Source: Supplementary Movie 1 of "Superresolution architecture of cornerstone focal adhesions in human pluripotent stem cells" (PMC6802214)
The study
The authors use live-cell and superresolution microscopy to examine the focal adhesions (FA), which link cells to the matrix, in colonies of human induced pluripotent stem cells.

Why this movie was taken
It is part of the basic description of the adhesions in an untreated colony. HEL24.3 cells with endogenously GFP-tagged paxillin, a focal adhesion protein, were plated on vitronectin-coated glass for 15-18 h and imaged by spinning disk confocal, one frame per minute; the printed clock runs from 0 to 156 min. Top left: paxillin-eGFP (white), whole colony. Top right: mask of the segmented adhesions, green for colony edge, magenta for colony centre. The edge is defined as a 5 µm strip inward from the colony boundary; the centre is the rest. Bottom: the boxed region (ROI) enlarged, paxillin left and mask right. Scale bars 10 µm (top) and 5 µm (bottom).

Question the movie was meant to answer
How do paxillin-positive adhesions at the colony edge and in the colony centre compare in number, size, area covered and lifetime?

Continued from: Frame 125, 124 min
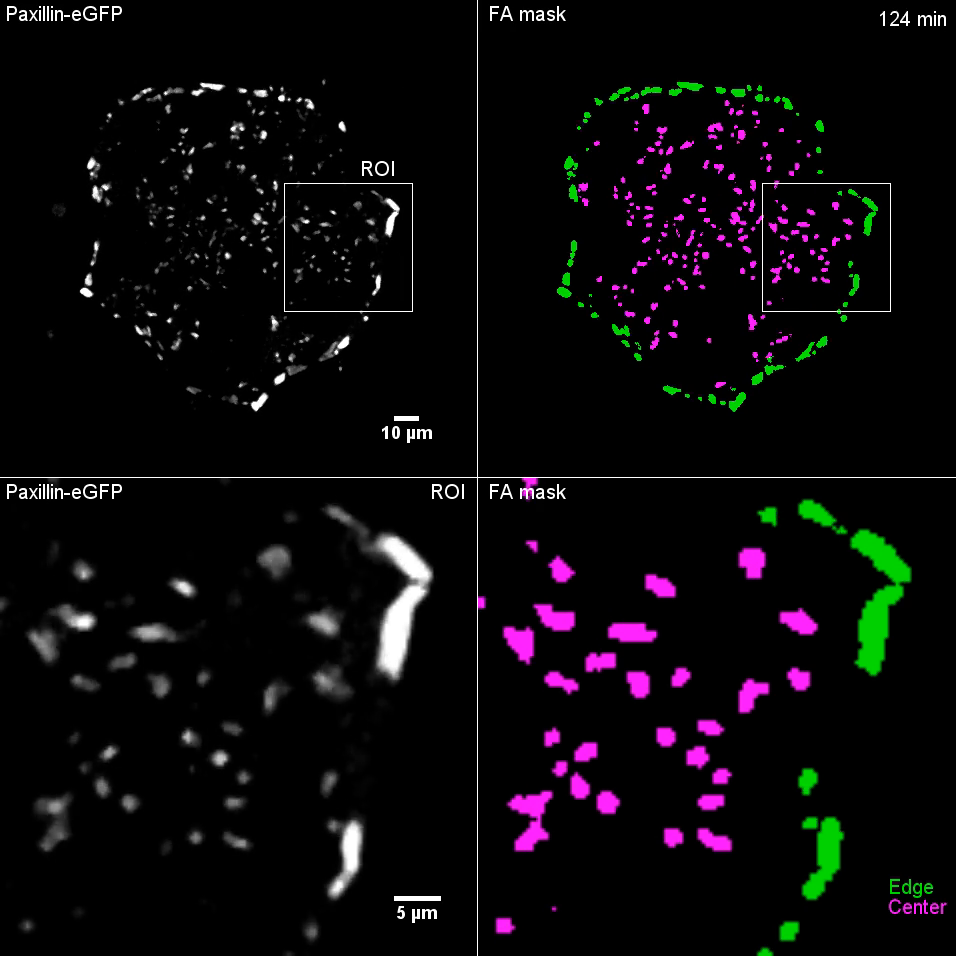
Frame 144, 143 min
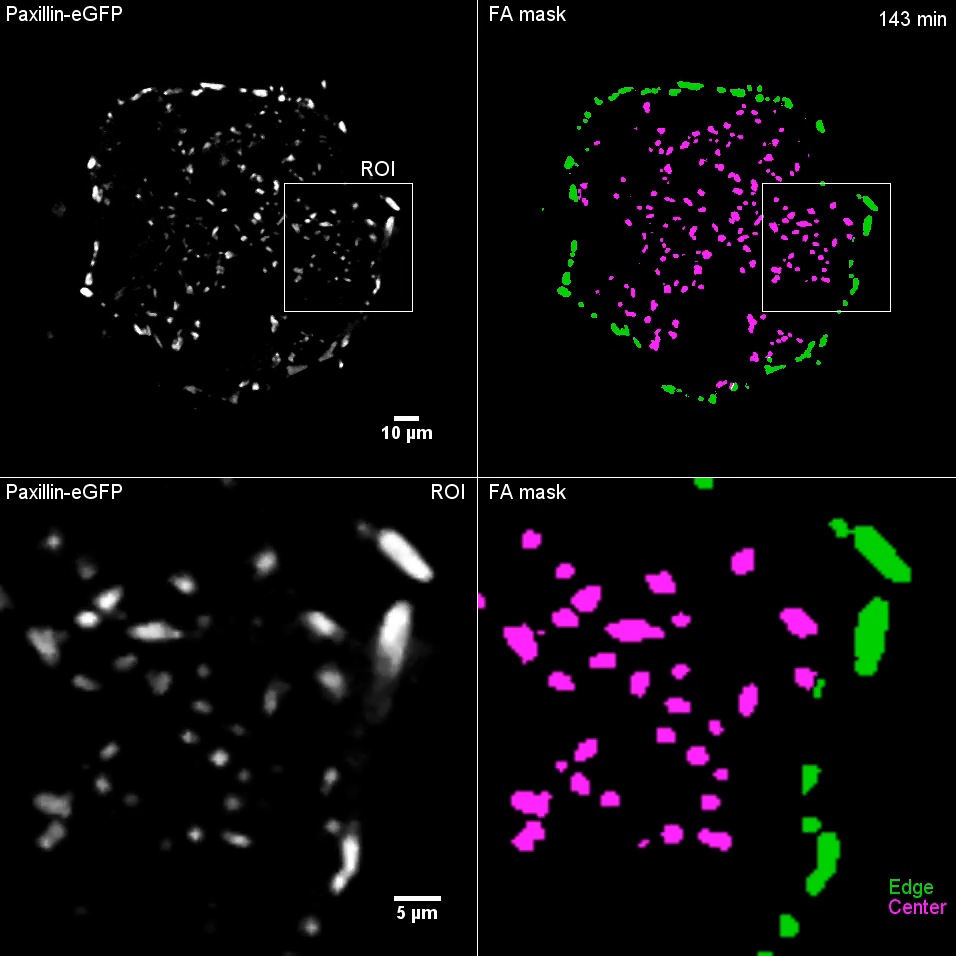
The rim cells now let go of some of their strongest anchors, so large size and long survival do not guarantee persistence at the edge either. At the bottom of the colony, the brightest rim plaque and the bright plaque beside it, both steady until 132 min, are dismantled together by about 134–135 min, and the few adhesions left nearby sit several micrometres farther inward. The release has therefore spread along the border. Loss of two neighbours together favours an edge cell retracting or moving over simple local turnover, though rounding for division remains possible.

In the ROI, the corner merger gives way abruptly between 141 and 143 min: the largest plaque narrows, dims and draws away from its neighbour, with diffuse paxillin beside and below it. In the same two minutes the lowest plaque and a bright rim plaque farther along the border also dim, so a whole stretch of edge seems to be losing tension or moving at once, although neither is measured. The slim rim adhesion above shrinks to a remnant.

Interior cells continue local exchange. A speck near the top becomes a bright adhesion by about 134 min. The patch beneath the oval one falls below detection by about 132 min, then recovers and strengthens from about 138 min, so it was not stably assembled earlier.

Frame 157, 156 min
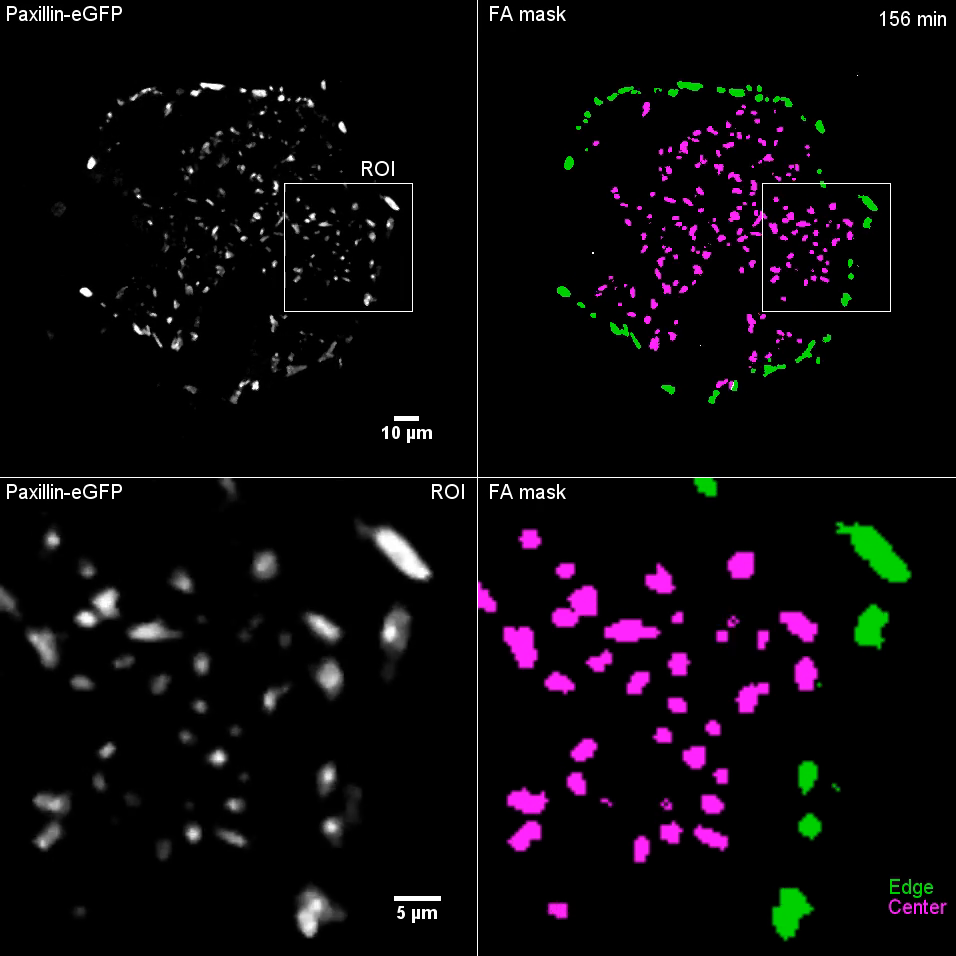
The rim cells now release long stretches of matrix abruptly, while interior turnover in the ROI stays gradual. Between 143 and 144 min the lowest large plaque in the ROI disappears, the bright rim plaque beyond it along the border goes too, and the largest plaque loses over half its paxillin signal. These sites span about 50 µm of edge, so one event probably freed them together. The largest then holds as a short, dim remnant rather than continuing to shrink. A small spot about 8 µm from the lost plaque grows by about 150 min into a bright, irregular cluster. An edge cell may have detached and re-anchored, shifting load there, though force and outline are invisible.

On the opposite side of the colony, two groups of rim adhesions fail together between about 149 and 152 min, leaving roughly 50 µm between two persistent bright plaques. Small adhesions remain or assemble farther inward, which fits the edge recoiling between surviving anchors.

In the ROI, the corner plaque persists, the patch beneath the oval adhesion strengthens, and most interior adhesions stay. Rim adhesions remain generally larger and interior ones more numerous, but size guarantees no long life: the rim's anchors can last for more than two hours, then fail within minutes.

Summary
The colony's cells grip vitronectin through adhesions that they continually build, enlarge and dismantle. Endogenous paxillin shows where the scaffold gathers, but not force. At the start, rim cells held long plaques lying mostly along the boundary, while interior cells held many smaller, variably oriented adhesions. Until about 120 min, the four large ROI rim plaques persisted, and some grew or joined neighbours (from 94 and 110 min). Rim cells also lined a bare stretch of the lower margin with new adhesions (about 24–60 min). Interior adhesions assembled and faded in rough balance; the long thin one disappeared by 86 min, whereas the oval one lasted throughout. From about 110 min, cells released grouped adhesions: a lower interior patch by 114 min and its rim by 120 min, two bright bottom plaques at 132–134 min, about 50 µm of rim on the ROI side at 141–144 min, and a similar stretch opposite at 149–152 min. Cell retraction, rounding or lost tension could explain this; none is visible directly.

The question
The movie answers much of it for one colony. Centre adhesions are about three times as numerous (roughly 150 against 55), but edge adhesions are about twice as dense per unit area, twice as large (means near 9–10 and 5 µm²) and brighter. They cover about a quarter of their strip, against 6–8% of the centre (boundary approximated). In the last 25 min the edge falls from about 57 adhesions to 41 and its coverage to about 20%, while the centre changes little.

Lifetime differs less simply. Of adhesions tracked from the start, about 56% at the edge and 22% in the centre survive to 120 min. Much of this reflects size: among those over 8 µm² the figures are 83% and 56%, and small ones are mostly lost in both places. Adhesions born during the movie last similarly at edge and centre. Many predate or outlast the recording, and splitting, merging and threshold crossings distort apparent lifetimes, so several colonies are needed.

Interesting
First, neighbouring rim anchors fail together within 1–3 min, at several sites, leaving gaps between surviving plaques. One cell may round for division or retract, or one actin bundle may detach; light damage is also possible because the losses cluster late. The grouping is clear, the cause uncertain. Membrane, actin and chromatin markers, with reduced light dose, would separate these.

Second, two rim plaques joined neighbours before failing: the corner pair merged by 94 min and separated by 143 min, and the lowest plaque extended by 110 min before its loss at 144 min. Merging might reinforce a loaded edge or concentrate load, but the two bright bottom plaques failed without fusing. A vinculin tension sensor and laser cutting of edge bundles would test it.

Third, the patch beneath the oval adhesion fell below detection, then strengthened to 156 min around the time the nearby largest plaque failed. Load or paxillin may shift inward, but the patch began recovering at about 138 min, before the failure at 141–144 min, so the plaque's loss cannot have started it. Ablating one rim plaque while measuring traction and paxillin exchange nearby would test whether load shifts.

